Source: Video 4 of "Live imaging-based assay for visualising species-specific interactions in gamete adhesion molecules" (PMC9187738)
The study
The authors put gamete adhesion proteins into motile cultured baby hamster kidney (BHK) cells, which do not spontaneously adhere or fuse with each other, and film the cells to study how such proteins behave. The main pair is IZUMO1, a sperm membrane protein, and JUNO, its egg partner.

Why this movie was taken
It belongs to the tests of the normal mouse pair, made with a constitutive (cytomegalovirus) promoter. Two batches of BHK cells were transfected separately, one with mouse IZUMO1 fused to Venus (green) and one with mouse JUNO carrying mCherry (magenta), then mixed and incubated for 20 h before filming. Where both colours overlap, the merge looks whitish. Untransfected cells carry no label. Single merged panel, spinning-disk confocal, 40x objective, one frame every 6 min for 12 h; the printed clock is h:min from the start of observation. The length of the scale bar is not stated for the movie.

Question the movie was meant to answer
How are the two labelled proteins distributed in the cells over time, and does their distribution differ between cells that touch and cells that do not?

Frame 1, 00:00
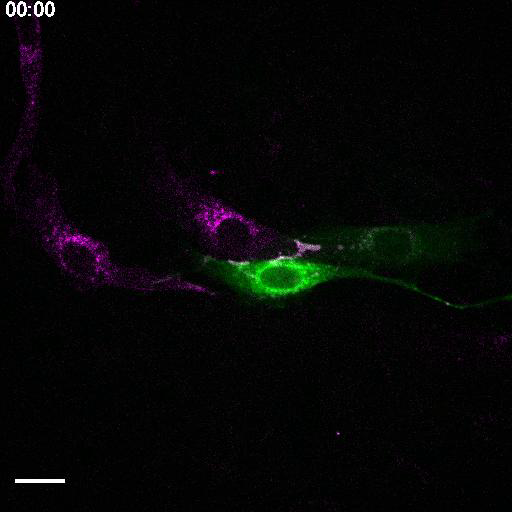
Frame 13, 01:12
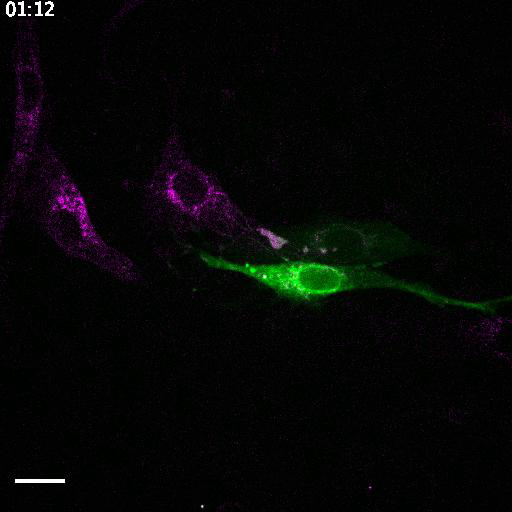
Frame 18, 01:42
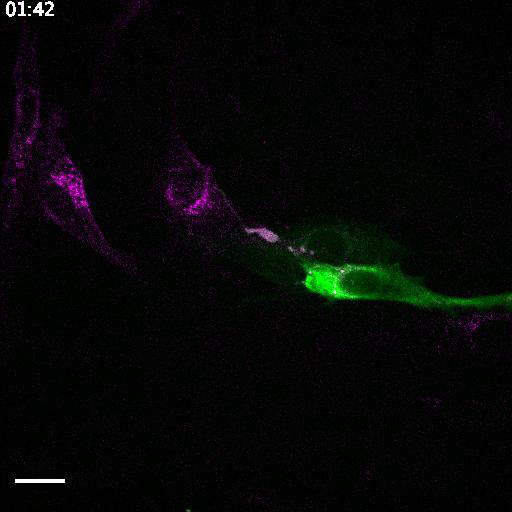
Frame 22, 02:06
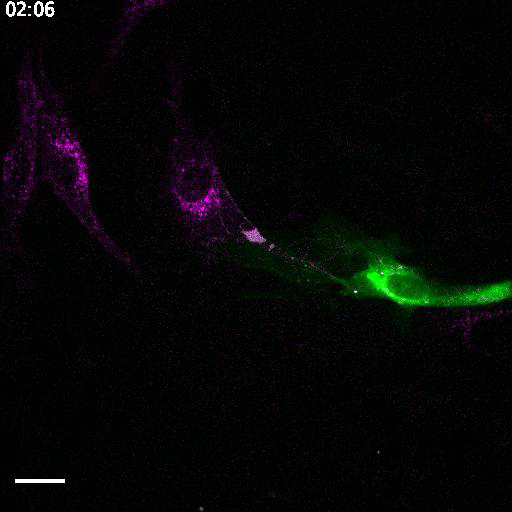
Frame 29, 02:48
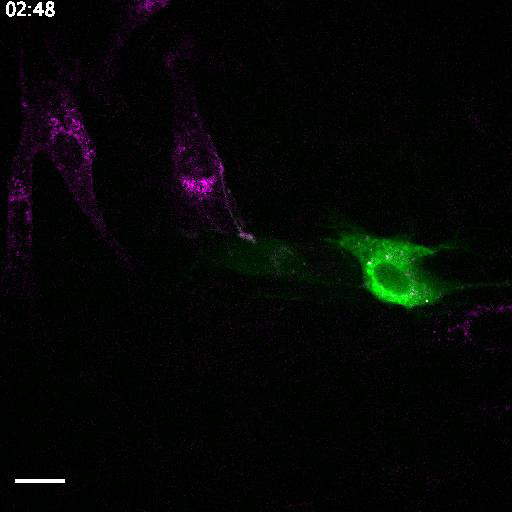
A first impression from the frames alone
Doubly labelled internal spots in IZUMO1 cells persist through division, as if JUNO had been taken from its partner. Seen: the dim IZUMO1 cell, never transfected with JUNO, has doubly labelled spots around its nucleus (03:36, 04:12). They are scattered at rounding, occur in both daughters by 05:30, and cluster beside the re-formed nucleus of one by 06:42-07:12. JUNO cells show no equally clear IZUMO1-bearing internal pool. Established: GPI-anchored and receptor-bound proteins can be taken up across cell contacts. Inference: preferential uptake by the IZUMO1 side, stored for hours. Autofluorescent lysosomes are the main rival because the cell is dim.

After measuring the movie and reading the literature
Red store in one IZUMO1 cell outlasts division
In one filmed division, a hamster kidney cell carrying the sperm protein IZUMO1 had a small red store beside its nucleus, possibly JUNO from neighbours, that thinned out as the cell divided, reappeared in both daughters and then faded in one of them; how it got there was not filmed.

Not testable with these files: whether the red is JUNO, where it came from, and which compartment holds it. No IZUMO1-only cells at this gain, no marker and no uptake event were filmed. One test came out against generality: a matched cell in Video 5 did not repeat it.

What is seen is one cell and one division. Colour is stored at half resolution, so isolated white pixels can be made by compression. After correction a red patch several pixels wide remains beside the nucleus of the dim IZUMO1 cell, red 12-44 against 4-6 in nearby cytoplasm for frames 35-73, with a local rise in green. It is there from the first frames, thins at mitosis, and appears in both daughters, nearly equal at frame 54 (20 and 16), unequal from frame 65 (about 34 against 7-10). The right daughter is near background by frames 105-121, so the store is not permanent.

Bleed-through and ordinary autofluorescence fit poorly but are not closed. Green of equal brightness in the same movie carries 2-3 units of excess red, the patch 10-42. In Video 5 an IZUMO1 cell that touched a JUNO cell and divided had no pool: red 4-7 although its green was twice as bright, with similar red sensitivity. Higher red in that movie, where checked, lay on contact edges and isolated dots. Display gain may still differ between movies.

The most likely single reading, about even odds, is JUNO acquired before filming. The authors count this event in 4 of 54 mouse pairs, in none with binding mutants, and picture a doubly labelled perinuclear mass in hamster cells. The main rival is slight JUNO expression from carried-over plasmid: the pool is present at time zero, does not grow, and resembles that of JUNO cells after division. Washing and trypsin before mixing, and the loss of accumulation in co-expressing cells (0/63), weigh against it. The green excess is not proof of joint storage, because IZUMO1 alone has a juxtanuclear pool.

Preferential uptake by the IZUMO1 side is not supported: the reverse direction is counted in 15 of 54 mouse pairs, and here an IZUMO1 patch stays on a JUNO daughter after separation.

The observation is confirmed; the interpretation is partly supported. Transfer is already published by these authors, and captured ligands inside recipient cells are known elsewhere. Only the filmed course through one mitosis was not found in print.

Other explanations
1. Weak JUNO expression in the IZUMO1 cell through plasmid carry-over (about 25%). For: present from the start, not growing; JUNO cells regather a similar juxtanuclear pool after division. Against: cells were washed and trypsinised before mixing; co-expressing cells did not accumulate (0/63) and lost surface IZUMO1 (Fig. S4), whereas this cell and its left daughter appear to join doubly labelled contacts. Low JUNO levels not excluded.
2. Autofluorescent lysosomes special to this cell (about 13%). For: both colours rise together; no untransfected control identifiable. Against a generic signal: absent in Videos 3 and 5, and green at JUNO-cell red peaks is median about 4, p99 13-20. But 324 small green peaks do occur in JUNO cells (43 above 8), so a weak green background exists.
3. Venus bleed-through from a Golgi pool, or codec/gain (about 12%). For: IZUMO1 has a Golgi-like pool; red does rise with green in Video 4 (9.5 at G 180-240). Against: pool excess over background is about 10 at frame 35 and 20-42 at later frames, against 2-3.3 for its green level, roughly 3-fold at frame 35 and up to 18-fold at 69. My earlier '8-15 times' was too narrow. The G 35-50 bin has p99 20.6, probably because it contains the pool.
4. Overlying JUNO fragment: poor fit, signal follows the nucleus and both daughters.

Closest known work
Nearest: PMC9187738 (source, opened): same assay, same JUNO-in-IZUMO1-cell event counted and pictured. What is left as new: one filmed mitosis of a cell with such a red pool.
PMC9477731 (opened, passages): CTLA-4 cells take mCherry/GFP CD80 from opposing cells into late endosomes/lysosomes; same kind, different pair; division not covered in passages read.
PMC2806835 (opened, passages): GPI-anchored proteins transferred by trogocytosis, inefficiently, between immune cells.
PMC9671554 (opened, passages): IZUMO1 in BHK cells, fusion; no JUNO transfer in passages read.
PMC8836802 and PMC10295932 (abstract openings only): unequal lysosome inheritance; review of GPI-protein transfer.

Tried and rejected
Single whitish pixels by eye: rejected (chroma subsampling). Plain red smoothing: replaced by codec-corrected red. Tracked maxima before frame 30 and after 78: JUNO cells or contacts, unused. Green peak counts (324 in 264,156 JUNO-cell blocks vs 175 in 22,917): depend on green noise, support only. Untransfected cells: none identifiable. Bright IZUMO1 cell: summed red rose from 1,530 (frame 43) to about 16,000-21,000 (46-55) and 32,000-36,000 (58-61) around its second contact, but was already 15,936 at frame 16 and 20,076 at 31; saturation, rounding and focus forbid an uptake claim. Unequal daughters as true asymmetric inheritance: rejected as unproved, since pools were equal at frames 54-57 and only one plane is imaged.

